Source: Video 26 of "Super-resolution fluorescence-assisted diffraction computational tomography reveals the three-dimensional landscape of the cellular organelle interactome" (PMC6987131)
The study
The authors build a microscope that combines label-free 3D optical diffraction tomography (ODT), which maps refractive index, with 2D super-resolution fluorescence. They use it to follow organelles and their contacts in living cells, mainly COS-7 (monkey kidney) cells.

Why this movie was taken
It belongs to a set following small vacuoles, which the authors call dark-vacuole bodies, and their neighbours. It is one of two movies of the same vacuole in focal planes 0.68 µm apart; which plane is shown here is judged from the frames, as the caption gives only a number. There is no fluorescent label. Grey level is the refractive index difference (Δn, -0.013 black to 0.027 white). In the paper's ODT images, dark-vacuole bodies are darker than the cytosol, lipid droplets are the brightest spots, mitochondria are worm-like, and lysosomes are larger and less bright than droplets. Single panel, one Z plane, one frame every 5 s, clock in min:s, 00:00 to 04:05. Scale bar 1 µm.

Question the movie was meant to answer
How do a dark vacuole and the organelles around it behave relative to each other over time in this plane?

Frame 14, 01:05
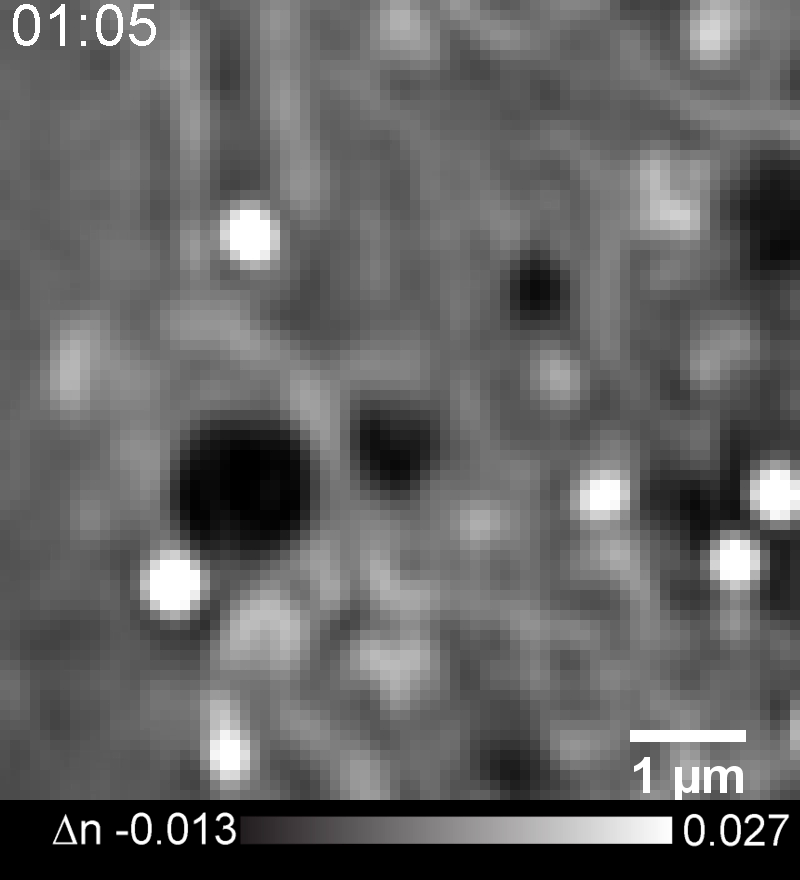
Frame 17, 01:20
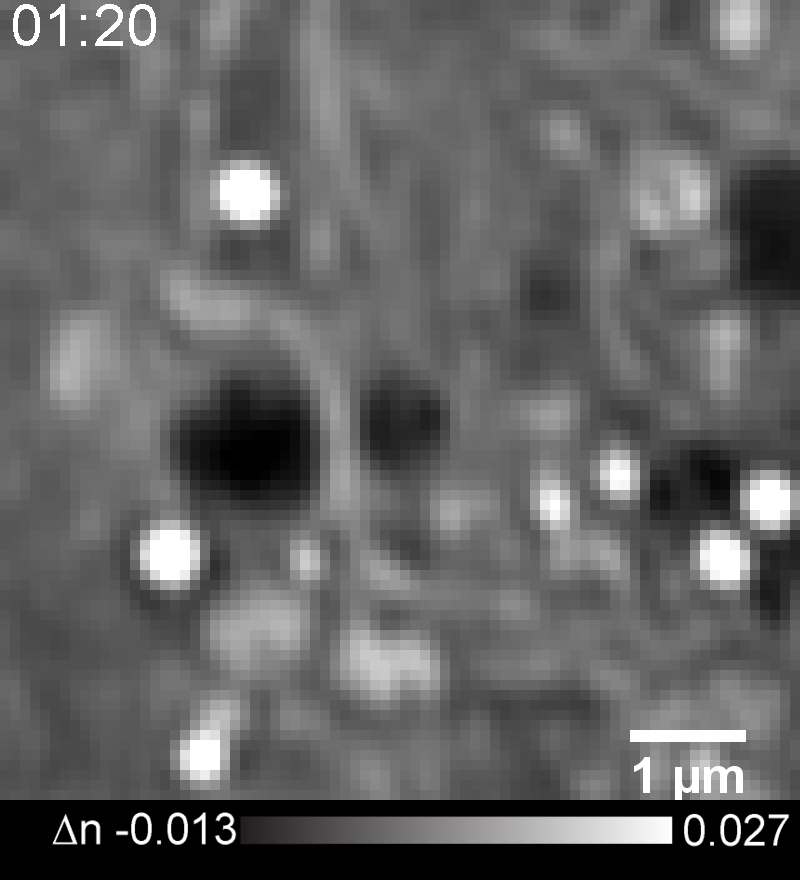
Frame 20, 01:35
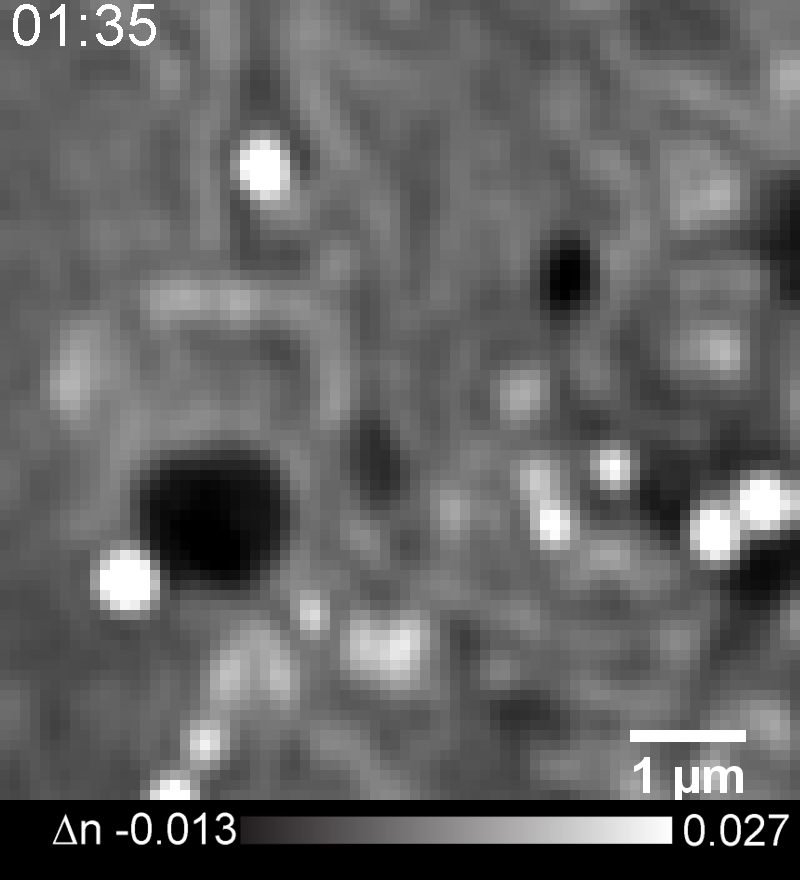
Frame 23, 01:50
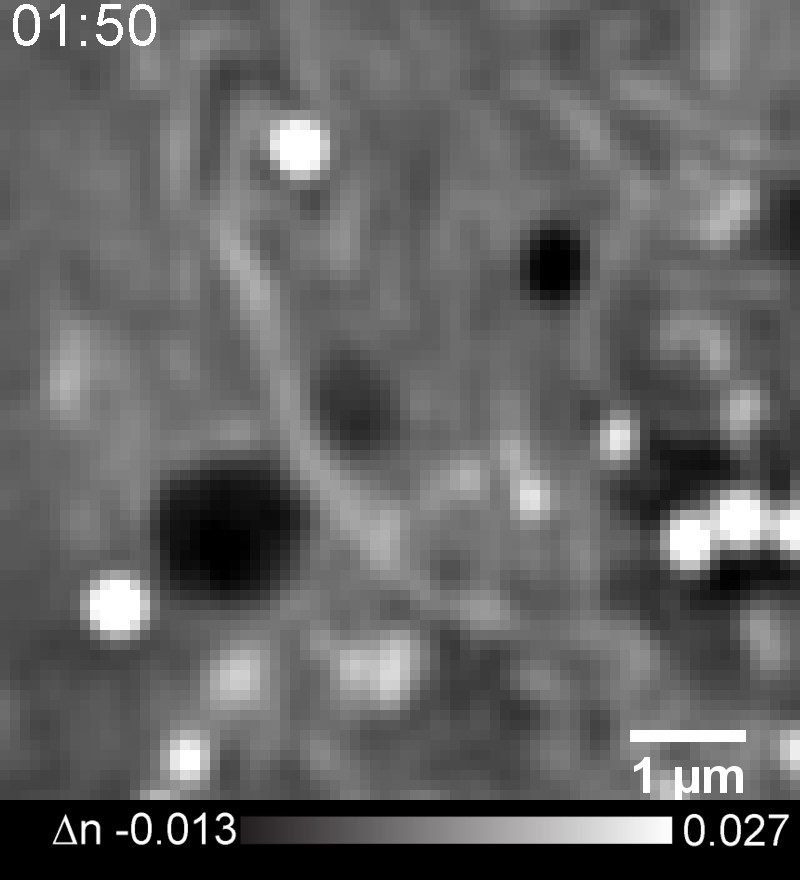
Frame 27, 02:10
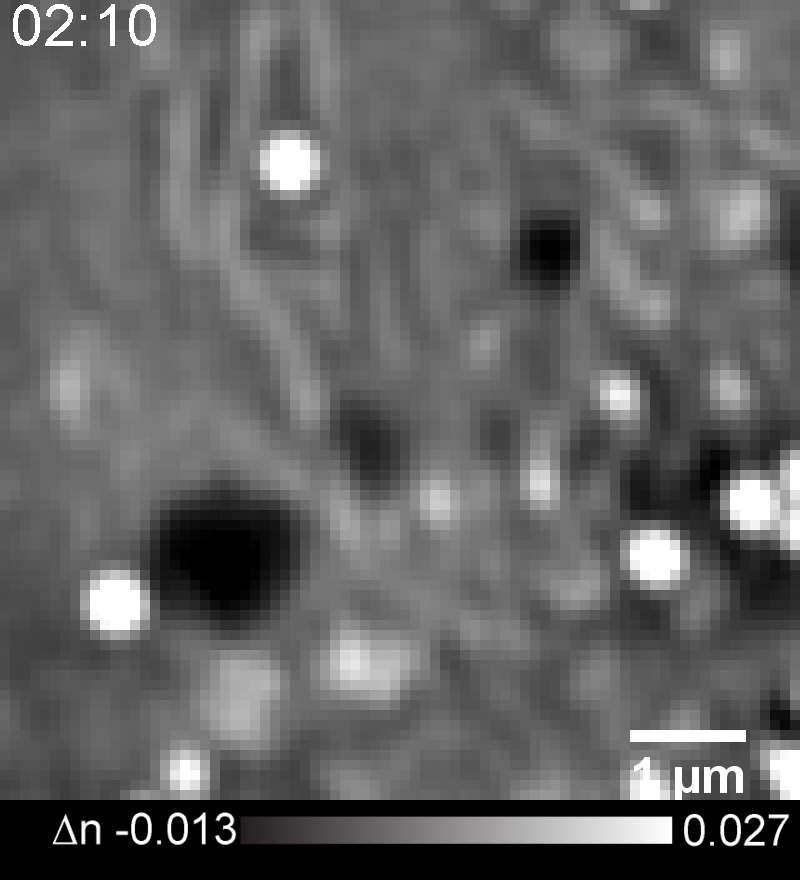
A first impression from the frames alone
A dense spot becomes the tip of a straight bright rod about 1 µm long, then the rod is gone. One of the spots left after the 01:15 separation carries a growing tail: a short bead at 01:20, a bead with a tail at 01:30-01:35, and a bright straight rod with a bead at its lower end at 01:45. By 01:50 only the bead and a faint streak remain. The rod is brighter than the nearby mitochondrial tubules, and the notes do not mention it. Candidates are a tubule drawn from a lysosome or endosome, a mitochondrion end with an attached droplet, or a tubule tilting through the plane. Appearing and vanishing in about 30 s fits tubulation or tilt.

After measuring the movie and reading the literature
Brief bright "rod" does not show a growing tubule
A bright rod that seems to sprout from a dense spot and vanish is most simply a crowd of fat droplets and a thin tubule-like piece crossing one optical slice, because its far end was there first and a companion slice shows bright droplets directly over or under its lower part.

The movie is one optical slice through a crowded region beside the nucleus. The reader saw a dense spot gain a tail, become a rod about 1 µm long and lose it within 30 s, and offered a drawn tubule or a tilting one. This is one event in one cell.

The rod is real in the pixels, but it does not grow like a tubule. Its continuous length from the bead is 0.37 µm at 01:20, 0.28 at 01:25, 1.04 at 01:30, 0.62 at 01:35, 1.12 at 01:40, 1.16 at 01:45 and 0.70 at 01:50. A separate spot already sits about 0.8 µm above the bead at 01:20 and 01:25, before the shaft, and a gap returns at 01:35.

The companion movie, Video 25, is the same field 0.68 µm away. At the same place it holds a saturated bright body, by its brightness lipid droplets, in 6 of 6 frames from 01:20 to 01:45, with a smaller lobe at its lower end from 01:30. It covers 0.52-0.68 µm of the axis from the bead. The bead is bright in both planes in 11 of 11 frames, and bead and body move together (r = 0.87 over 10 steps; one neighbouring bead, 0.36). The bead therefore probably belongs to a droplet cluster.

My first draft took the shaft to be light spilled from these droplets. Further measurement weakens that. Spill exists on average (+35 grey in 215 droplet-frames, +9 to +12 time-shifted), but the +90 at 01:40 exceeds all 34 other large-droplet frames, and a droplet probably the same one often gave no spill earlier. The rod is also narrower, 0.28-0.35 µm, than the body at its widest, 0.5 µm, although clipping inflates the latter. A correlation expected from a depth shift is only marginal. Probably a real narrow piece, such as a mitochondrial end, lies over the droplets and spill adds to it. A thin Video 25 ridge runs 0.15-0.41 µm from the tip at 01:35-01:45 but is not shown to join it.

Seen: broken length history, a pre-existing far end, and droplets in the neighbouring plane. Untested: motion in depth, the identity of shaft and tip, and any pulling. The reader's tilt and attached-droplet candidates are favoured at about 80% as a one-plane effect; true extension and retraction keeps about 15%.

The paper prints the rod unmarked in Fig. 5m at 01:40 and does not discuss it. Labelled mitochondrial tubulation in COS-7 cells is a resemblance only. Interest is low; the full Z stack would settle it.

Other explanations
(a) Within the one-plane reading: a mitochondrial or other tubule end tilting through the slice, lying on or attached to the droplets, about 45%; droplet spill plus a separate end, about 35%. For the tubule: uniform narrow width, high brightness, a thin Video 25 ridge towards the tip 0.15-0.41 µm away at 01:35-01:45. Against it: brighter than nearby tubules, ridge offset and not shown to join. (b) A tubule really extended and retracted (lysosome, endosome or mitochondrion), about 15%. For: rod-and-bead form, about 25 s life. Against: far end already present, gap at 01:35, two long-short-long changes in 15 s; no label. (c) Noise, display or duplicated frames, under 5%: the rod is far above background in 3 frames and the frames all differ.

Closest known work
Nearest: PMC6987131 (source, passages and Figs 4-5 opened): same field, both planes, short LD-mitochondrion contacts described as a class; the rod is printed but not discussed. What is left as new: nothing established. PMC7478960 (passages opened): mitochondrial dynamic tubulation in labelled COS-7 cells, tubules extending and retracting, some with a nucleoid at the tip; similar outline, but here there is no label, the far end pre-exists and droplets overlie. PMC6922317 (passage and abstract opened): refractive-index tomography of LDs and mitochondria, axial resolution 400 nm; no such rod in what I read. PMC12459091, PMC11188082 (abstracts only): LRRK2-driven lysosomal tubulation of damaged or dysfunctional lysosomes; no evidence links it to this.

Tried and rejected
Steady growth from the bead: rejected. Chance overlap with Video 25 droplets: unlikely (step correlation with one neighbour control, time-shifted control). Spill as the sole source of the shaft: tried and not supported, so withdrawn as a shown result. Misregistration: 0 px at two of four frames, 10 px (one native pixel) at the others, vacuole centres under 5 px apart. Search for elongated bright objects: too loose, mixed mitochondria, merged droplets and other tubules. Region segmentation merged the rod with the body below, so line profiles were used.

